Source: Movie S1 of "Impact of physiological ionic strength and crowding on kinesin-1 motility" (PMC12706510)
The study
The authors compare how a purified kinesin-1 motor behaves inside living cells and in reconstituted assays with different ionic strengths and crowding agents.

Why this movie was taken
It is the movie of Fig. 1A, the basic in-cell recording. A mouse embryonic fibroblast (MEF) transiently expresses GFP-tagged tubulin (cyan). Recombinant K430 (rat kinesin-1 residues 1–430, without the cargo-binding tail, carrying three SNAP tags and labelled with Alexa Fluor 647; magenta) was delivered into the cells by fusion with liposomes. Single view, two colours merged, confocal Airyscan imaging at 25°C. White arrowheads mark example K430 spots chosen by the authors. The printed clock runs from 00:00 to 02:07, apparently min:s, so about 1 s per frame; the methods state acquisition every 0.2 s and the Fig. 1A stills are 1.3 s apart, so the exact frame interval is unsure. Scale bar 2 µm.

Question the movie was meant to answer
How do the K430 spots behave inside the cell over time, and how does any movement relate to the microtubules?

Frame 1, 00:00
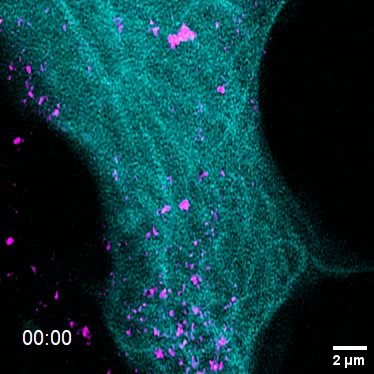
This fibroblast's microtubules are polar tracks of tubulin, with plus ends mostly facing the cell periphery in typical fibroblasts. Kinesin-1 is a two-headed motor that hydrolyses ATP to step 8 nm at a time toward the plus end. K430 keeps the motor heads and the start of the coiled coil but lacks the cargo-binding tail, which also folds back to inhibit the full-length motor. It should therefore be active without cargo, so the experiment asks whether it can bind and walk through real cytoplasm, with its salt, crowding, organelles and competing microtubule-bound proteins.

At the start, GFP-tubulin fills the cell body as a haze, probably unpolymerised subunits plus out-of-focus microtubules, with faint fibres running along the cell's long axis and a thin strand extending into a side process. K430 is already present within the cell outline as many small spots, densest at one end of the cell body, some in short rows roughly parallel to the fibres. Small spots could be single dimers or a few motors; micrometre-sized patches are more likely aggregates or liposome remnants. Spots beyond the cell edge are probably stuck to the glass and offer an immobile reference. One frame cannot distinguish walking, diffusing and trapped motors.

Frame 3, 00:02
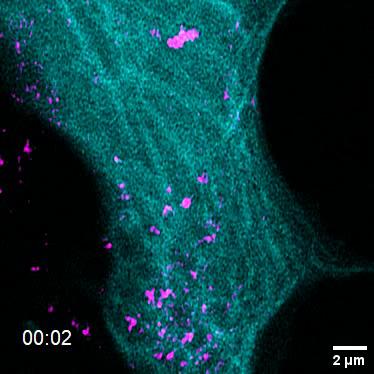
K430 in this cell already splits into two populations. The larger assemblies are held in place: the big patch, the compact one midway along the cell body and its neighbour keep their positions to within a few tenths of a micrometre, with flickering outlines. They are probably aggregates or liposome material too bulky or too firmly anchored to travel. Most small spots are replaced from one frame to the next, so these motors are moving, binding and releasing, or leaving the focal plane.

At a typical kinesin-1 speed of roughly 0.5–0.8 µm/s, a walking motor would cover about the spacing between crowded spots each second, so identities cannot be matched here. No spot makes a convincing run along a fibre, and the population shows no shared direction, so walking is neither shown nor excluded.

My earlier immobile reference needs correcting: many spots outside the cell also shift or vanish, so some are loosely attached or floating.

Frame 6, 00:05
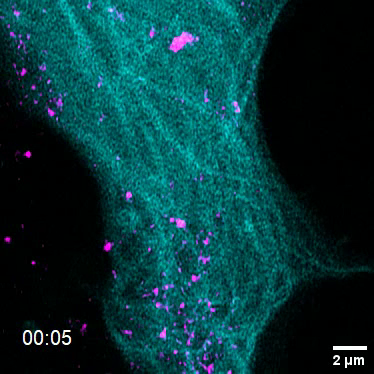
One of the assemblies I called held in place is now travelling. The compact K430 body midway along the cell shifts about 1.3 µm in 3 s toward the crowded end of the cell body, advancing every second, fastest at first (about 0.7 µm, then 0.3 µm per second). Another spot appears beside it and shares its last step.

This is local transport rather than cell or stage drift, since the large patch, the cell outline and a fading spot nearby barely move. Free diffusion of so large a body would probably cover less ground and keep reversing. K430 motors pulling together is the simplest guess, with slowing from load or obstacles. Dynein hauling an endosome with trapped K430 could look the same, because microtubule polarity is unknown. The path roughly follows the cell's long axis, as the fibres do, but no single microtubule under it is resolved.

The small spots still turn over too fast to match, with no common direction.

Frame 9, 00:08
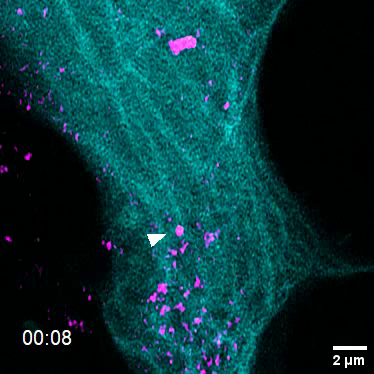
The travelling K430 body, now arrowed by the authors as an example spot, is losing speed and has almost stopped. It gains about 0.3 µm in the first second, then roughly 0.1 µm or less in each of the next two, always toward the crowded end of the cell; the last step is close to measurement error. A motor walking freely would probably hold its speed until it detached, so this steady slowing suggests growing resistance: motors pulling against a tether or the crowded network, or opposed by other motors. Passive recoil of a body tugged and then released would slow in the same way, so the slowdown weakens the case for a simple kinesin run. No single microtubule is resolved beneath it.

Farther toward the crowded end, K430 appears as a new bright cluster that keeps its place to within about 0.2 µm for two seconds, probably another trapped or anchored assembly. The small spots around it still turn over without a shared direction.

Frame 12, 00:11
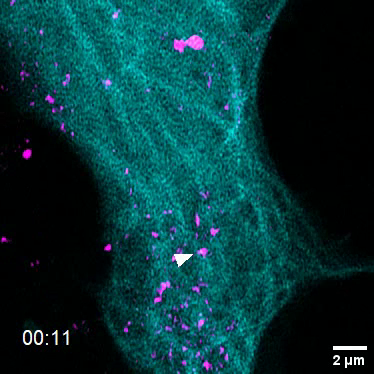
The K430 body that had nearly stalled is moving again. It covers about 1.8 µm in 3 s, with steps of roughly 0.5, 0.6 and 0.7 µm, none of them backward. This restart corrects my last note: the slowdown was a pause, and passive recoil no longer explains the whole movement. The path now veers obliquely toward the side of the cell bearing the thin process, while the cell outline stays put. That sustained, straight run of about 0.6 µm/s falls within the usual range for kinesin-1, so active K430 stepping is now the stronger reading. The motors may have cleared an obstacle or switched tracks during the pause. Dynein-driven transport remains possible, since no microtubule or its polarity is resolved beneath the body.

Other K430 stays put: a spot that appears beside a tubulin fibre holds its place for two seconds, probably bound without stepping. The large anchored patch separates into two lobes, so it probably comprises at least two adjoining bodies.

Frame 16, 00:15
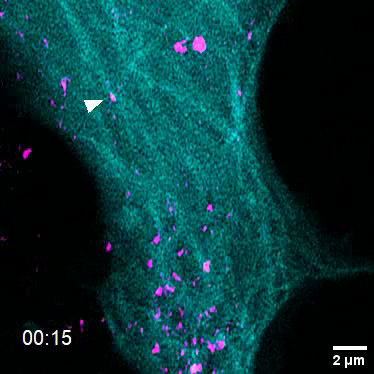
The K430 body resumes travel along the cell's long axis toward the crowded end, then parks again. It gains about 0.2 µm in the first second and 0.6 µm in the next, then 0.1 µm or less per second, although the cell outline and the anchored pair hold still. This second stop makes saltatory, run-and-pause transport the better description: probably motors that step at kinesin-like speed when free and stall at obstacles, tethers or opposing motors. Its oblique detour was short, perhaps a brief track switch.

A second, much smaller K430 spot, newly arrowed, lies beside a faint tubulin fibre far from the crowd. If it is one spot, it moves about 0.8 µm in a second, roughly parallel to that fibre and in the same overall direction as the body. That would fit a walking motor on a microtubule, but one step cannot exclude diffusion or replacement by another spot. The remaining small spots still turn over without a common direction.

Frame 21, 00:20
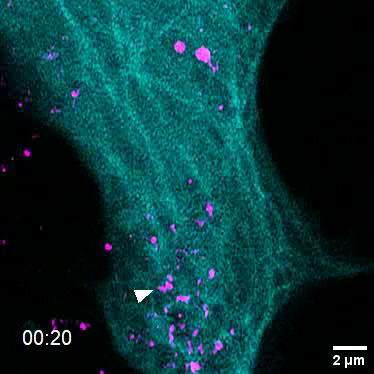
One of the two bodies in the large anchored K430 patch has broken into motion, so "anchored" was too strong for it. It holds within about 0.2 µm until 00:19, when a short tail appears on its crowded-end side. It then shifts roughly 0.6 µm that way in one second, tail leading, while its partner stays put. This is therefore a local pull rather than drift. A tail extended ahead of the load suggests motors drawing out membrane, as kinesins do from giant vesicles in reconstituted systems (PMC4557341), though a small spot beside it could look alike.

K430 also gathers at a new place midway along the cell. A small spot there at 00:15 more than doubles in signal by 00:18 and then holds still, while a spot at the cell margin keeps its brightness. Motors may be joining a trapped assembly, or a larger body may be entering focus. The body that ran earlier is a separate object nearer the crowd and only creeps, about 0.5 µm in 5 s.

The small arrowed K430 spot creeps about 0.3, then 0.2 µm along its tubulin fibre, stops, and is gone by 00:19, which favours binding with at most a brief run. The newly arrowed cluster stays in one place but keeps changing shape, probably through motor exchange.

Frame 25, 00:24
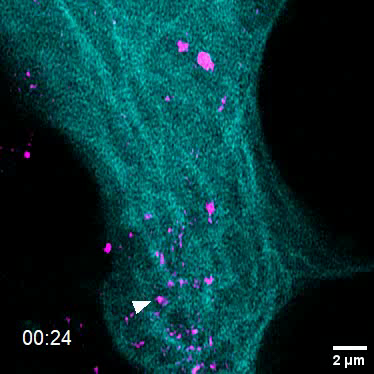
K430 assemblies keep edging toward the crowded end of the cell, in two different styles. The arrowed cluster barely shifts for a second, then creeps about 0.7 µm over the next three, at 0.2–0.25 µm/s, while condensing from several spots into mostly one. I wrote that it stays in one place; it now looks like a slowly dragged or loosely held group, though motor exchange along a track could also shift its centre. The compact body beside it is the one that ran from midway along the cell at 00:09–00:13. After creeping to a halt it holds still for two seconds, jumps about 0.6 µm in one, and stops again, so the same load keeps alternating kinesin-like bursts with pauses.

The body that gathered midway along the cell stays fixed, so the cytoplasm is not simply flowing. The repeated direction fits K430 walking toward plus ends there, but polarity and the individual tracks remain unresolved.

The upper patch gains only about 0.4 µm in 4 s. Its apparent tail vanishes, then a separate spot appears, which weakens my membrane-pulling idea.

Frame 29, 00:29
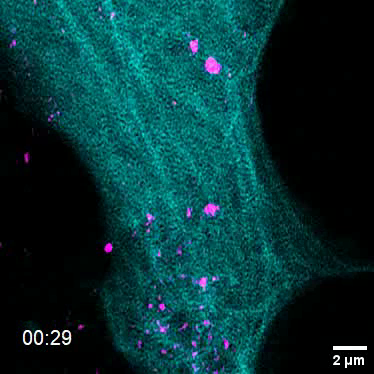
K430 assemblies in this stretch creep, reverse or stall, and none makes a kinesin-like run. The compact body beside the arrowed cluster, the earlier runner, drifts about 0.4 µm back from the crowded end by 00:27, jumps roughly 0.5 µm toward it in one second, then slips slightly sideways. A single plus-end motor team on one track should not reverse. This suggests elastic recoil, a track switch, opposing dynein or confined jiggling, and weakens my reading of repeated one-way steps as K430 walking.

The arrowed cluster gains only about 0.4 µm, then dims and breaks into smaller spots as its arrow disappears, which fits a loose group shedding or exchanging motors. The midway body that gathered after 00:15 stays in place and brightens further, and another begins to gather level with it, nearer the margin away from the process. Both could be sites that capture K430, or bodies coming into focus.

Both bodies in the upper patch now creep 0.5–0.7 µm toward the process-bearing side, so the larger one is not fixed either. Because they move together while the midway body and cell outline hold still, they probably share a local tether or moving cytoplasm. Small spots still cannot be tracked.

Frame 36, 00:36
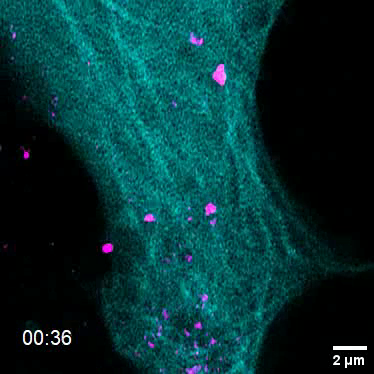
K430 assemblies that seemed linked now part, so I withdraw my guess that the upper pair shared a local tether or was carried by moving cytoplasm. The pair stays together until about 00:33. The larger body then shifts roughly 0.5 µm toward the crowded end in 3 s, while the smaller one, breaking into lobes, shifts a similar distance the other way. Opposing forces, perhaps on different tracks, fit better, though reshaping could account for part of the smaller body's shift.

The compact body nearer the crowd dims briefly, jumps about 0.9 µm toward the crowded end by 00:31, and gains another 0.5 µm by 00:33. It parks for 2 s, then slips back about 0.3 µm as it fades. Its best second is kinesin-like, but the stop and backslip again suggest stalling and recoil.

Between it and the parked midway body, two small spots in an oblique row stay within about 0.3 µm from 00:33 to 00:35, then cannot be matched. A walking motor would have covered over 1 µm, so these are probably K430 bound without stepping.

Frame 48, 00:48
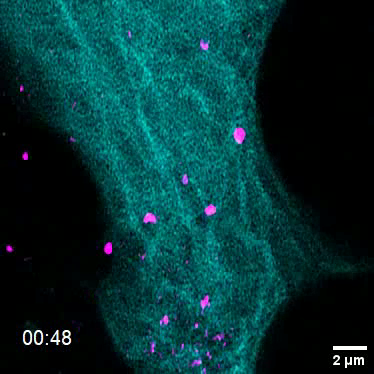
The larger body of the upper pair, which I first took for anchored K430, makes the longest run so far. It creeps at about 0.1 µm/s until 00:41, then sets off abruptly and covers about 3.2 µm in 5 s, averaging 0.6 µm/s with uneven one-second steps of roughly 0.35 to 0.95 µm, and slows to under 0.2 µm/s by 00:48. It covers about 3.7 µm in all with no clear reversal during the run, while the midway body and cell outline stay put. Its path follows a faint tubulin fibre that lay ahead of it, probably a bundle, which strengthens the case for microtubule-based transport. It is somewhat elongated while creeping, rounds up as it sets off, and stretches to about 1.5 µm for a single second at 00:44, in mid-run. A soft load strained by its motors could do this, but the stretch does not precede the run, so it is not evidence of a tether giving way. K430 teams remain the simplest guess, but dynein is not excluded because polarity is unknown.

Its former partner stays within about 0.3 µm until 00:46, so the pull is local. Nearer the crowd, a compact K430 body, if it is one object, advances about 0.8 µm by 00:40 and is back by 00:44, so not all transport is one-way.

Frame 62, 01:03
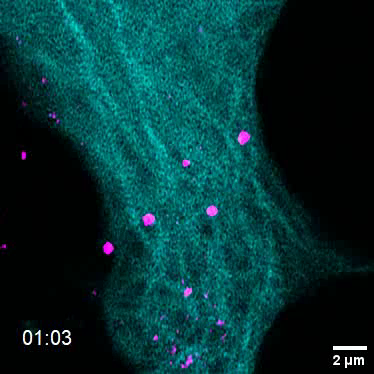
K430 transport now runs against the trend I described: while the large assemblies sit still, smaller ones edge away from the crowded end. The three big bodies inside the cell, probably including the one that just made the long run, stay within about 0.3 µm for 15 s. One changes from lobed to round without travelling, perhaps a soft load relaxing once motor pull ends.

The compact K430 body nearest the crowd barely moves until 00:56, then speeds to about 0.2 µm/s. It gains roughly 1 µm by 01:01, obliquely away from the crowd, then slips back slightly. A smaller body midway along the cell, if it is one object, also retreats about 0.8 µm by 00:54, then wavers in place.

With neighbours holding still, bulk flow is unlikely. Opposing dynein, mixed microtubule polarity or elastic recoil could each explain such slow retreat, so my inference that plus ends face the crowd is weaker still. Single-motor walking remains unresolved among the small spots.

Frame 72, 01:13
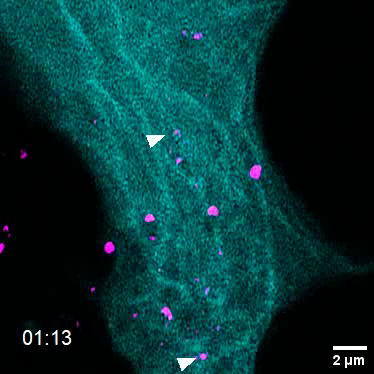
Fast transport resumes, so the retreat I described was not a lasting reversal. The big K430 body along the process-bearing side creeps at about 0.1 µm/s until 01:10. It then covers roughly 0.6 µm by 01:11 and 0.8 µm more by 01:12, about 0.7 µm/s, and has stopped by 01:13, while the two other large bodies hold still. It lengthens only slightly and stays near a curved tubulin fibre that continues ahead of it. The abrupt start after a creep repeats its earlier long run, as if a restrained load were intermittently released to its motors. Kinesin-1 teams fit, but dynein is still possible.

The compact K430 body nearest the crowd, if it is one object, also runs: between 01:06 and 01:09 it crosses the cell by about 1.6 µm, away from the process-bearing side, at up to 0.8 µm/s, then drifts partly back. Its course across the long axis shows that K430 loads do not share one direction; it may use a differently oriented track, but none is resolved beneath it.

One small spot at the sparse end stays within about 0.3 µm from 01:05 to 01:11, and the newly arrowed spot in the crowd does the same from 01:10, probably bound or trapped K430 that is not stepping.

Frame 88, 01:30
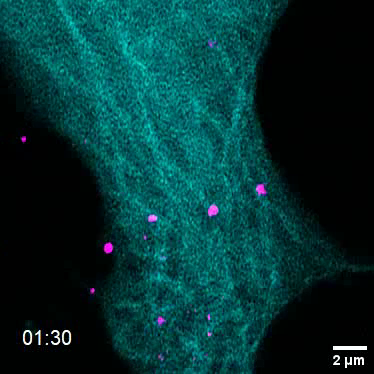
The big K430 body along the process-bearing side stays parked after its fast phase. It keeps within about 0.3 µm until 01:22, shifts roughly 0.6 µm by 01:25, then creeps at about 0.1 µm/s, still toward the crowded end. Its motor team, if kinesin, probably stays attached but loaded. The two other large inside bodies scarcely move, so the cytoplasm is not carrying everything along.

Smaller K430 spots creep in opposing directions. The arrowed spot farther back, if one object, slides about 1.6 µm toward the crowd over 12 s, slowing from 0.2 to 0.1 µm/s. The arrowed one in the crowd drifts about 0.8 µm the other way by 01:25 while dimming, so my "bound or trapped" label was too static. The compact lobed body there retreats about 0.5 µm by 01:23 and then fades, while a separate spot about 0.8 µm nearer the crowd, already present beside it, takes over as the brightest K430 at that place. Such slow, mixed motion fits hindered motors, opposing dynein or tethered diffusion better than free kinesin-1 walking.

Both arrowed spots are no longer identifiable by 01:30, probably through bleaching, detachment or loss of focus.

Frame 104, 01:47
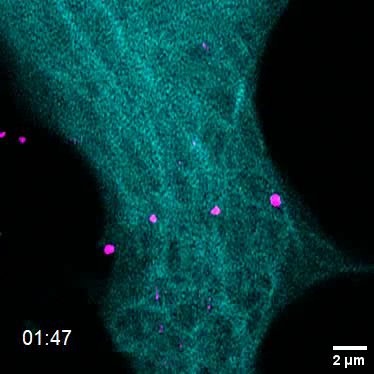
The big K430 body along the process-bearing side makes one more short advance, then parks. It covers about 1.1 µm in 5 s (0.2–0.3 µm/s), obliquely toward the crowded end and the base of the process, where a faint tubulin fibre continues ahead. It slips back roughly 0.2 µm by 01:38 and holds to 01:47. The slow pull, recoil and stop suggest motors working against a load, probably kinesin-1, with dynein still possible. The two other large inside bodies stay put, so this is local.

The compact body in the crowd stays within about 0.3 µm until 01:35. At 01:38 almost no small K430 spots are visible, but several are back by 01:39. So brief a gap is not lasting detachment or bleaching of the motors. The large bodies and tubulin fibres look much the same through it, so a focus change is not demonstrated either; with only about five spots left, their usual blinking in and out could produce it. Disappearance for one second is therefore poor evidence of unbinding. Two small crowd spots then hold within 0.2 µm from 01:41 to 01:44, as bound, non-stepping K430 would, before becoming unmatchable.

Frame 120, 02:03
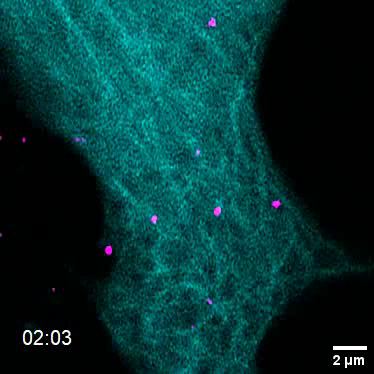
K430's largest body has nearly stopped running: it stays within about 0.2 µm until 01:58, shifts roughly 0.4 µm toward the crowded end by 02:00, then holds. The two other large inside bodies scarcely move, so this is another small, local pull on a restrained load. It looks smaller by 02:03, through reshaping, partial loss of focus or motor loss.

In the crowd, K430 keeps returning to one site. A row of three spots at 01:50 gives way to one or a pair within about 0.5 µm; none is visible at 02:00, then one is at 02:03. That suggests motors exchanging or held at a trapping site, although a focus dip could explain the gap.

At the sparse end, a small spot, if one object, stays put from 01:55 to 01:58, then moves about 0.9 µm away from the crowd by 02:03, fastest at roughly 0.3 µm/s. This slow outlier fits opposing dynein, mixed microtubule polarity or tethered diffusion; no fibre beneath it is resolved.

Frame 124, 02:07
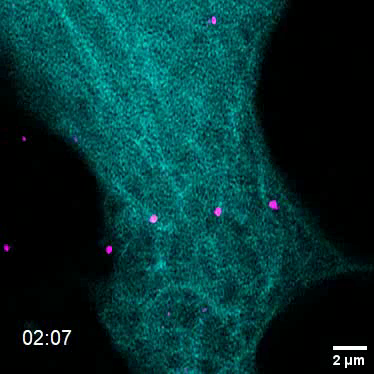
K430 ends the movie mostly at rest. All three large bodies inside the cell hold within about 0.2 µm for 4 s. The process-side body looks bigger again at 02:04–02:05, so its smaller size at 02:03 was probably a brief change of focus or shape rather than lasting motor loss. The spot at the sparse end also stays within about 0.2 µm, so if it is the one that was retreating, it has stopped.

In the crowd, K430 persists near its recurrent site until 02:05, disappears at 02:06 and reappears about 0.7 µm farther on at 02:07. That could be a displaced spot or a new one. A dim midway spot shifts about 0.3 µm away from the crowd in one second, then is lost.

Overall, K430 assemblies showed intermittent, sometimes microtubule-aligned transport at kinesin-like speed between long stalls. Loaded kinesin teams fit, but unknown polarity leaves dynein possible, and single-motor walking was never resolved.

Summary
Kinesin-1 normally walks toward microtubule plus ends. K430 lacks the cargo-binding, autoinhibitory tail and should walk without cargo. Here, larger K430 assemblies, probably aggregates or liposome material, alternate short runs with long stalls. One sets off at 00:02–00:03, slows by 00:08, runs at about 0.6 µm/s at 00:09–00:11, and advances again in bursts at 00:13, 00:24 and 00:30; if still the same object, it crosses the cell by 1.6 µm at 01:06–01:09. Two new bodies gather midway along the cell from about 00:15 and 00:28 and then stay put. Upper neighbours part at 00:33–00:36, and smaller bodies retreat from the crowded end at 00:50–01:01. The largest covers about 3.7 µm along a faint tubulin fibre between 00:36 and 00:48, runs again at 01:10–01:12, and is nearly at rest by 02:07, about 11 µm from its start if it is the same body throughout. A spot at the cell margin and the tubulin pattern barely shift, ruling out stage drift. Small spots fall from about 90 inside the cell to fewer than ten; most could never be followed. K430 teams pulling restrained loads are the simplest reading, but dynein remains possible.

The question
Partly answered. K430 spots behave in mixed ways: many hold still, some creep forward or back, and a few assemblies make kinesin-like runs (00:09–00:11, 00:41–00:46, 01:06–01:09, 01:10–01:12). The largest body's two runs follow tubulin fibres, the best evidence for microtubule-based transport; the 01:06 run cuts across the long axis with no fibre resolved. Most spots overlie no resolved microtubule, and polarity is unknown. Single-motor walking is neither shown nor excluded. In living COS cells a similar tailless kinesin-1 moved at 0.83 µm/s for about 0.9 µm per run (PMC2749942), so a run would last about one printed second and span hardly one frame here. Of small spots in the crowd, only about 30% keep their place for a second, and those that change show no shared direction. The companion movie with an early-endosome marker shows K430 bodies overlapping endosomes in under a tenth of cases, close to chance, so early endosomes are unlikely to be the usual load; late ones are untested. Speeds depend on the uncertain clock: 1.3 s frames would lower them by about a quarter, while 0.2 s frames would raise them fivefold, beyond usual kinesin-1 speeds.

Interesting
1. The largest body creeps for many seconds, then abruptly runs at 0.6–0.7 µm/s (00:41, 01:10). Its motors may be released from a tether or from opposing motors. The abrupt starts are clear; the mechanism is a guess. Elongation is weak support: the body is longer while creeping before the first run and stretches for one second in mid-run, but hardly lengthens in the second. In reconstituted vesicles, elongation accompanies dynein–kinesin tug-of-war during pauses (PMC10662051). Test: image an ATPase-dead K430, inhibit dynein, and map plus ends with EB3.

2. Small K430 spots decline more than tenfold while GFP-tubulin loses only about a tenth of its signal. Bleaching, focus change, clearance or merging could explain this. The decline is certain but its cause is not; spots outside the cell also thin out, favouring bleaching or focus over a purely cellular process. Test: vary the laser dose and take z-stacks, comparing with spots fixed to glass.

3. Two of the three large bodies at the end were not visible at the start. They brighten in place from near nothing, peaking around 00:31 and 00:54, while small spots dwindle. K430 may collect at trapping sites, but a spot at the margin brightens too between 00:20 and 00:47, so a focus change may contribute, and capture was not seen. Confidence is high for the brightening, low for its cause. Test: take z-stacks, co-label liposome lipid, and use FRAP to measure K430 exchange.

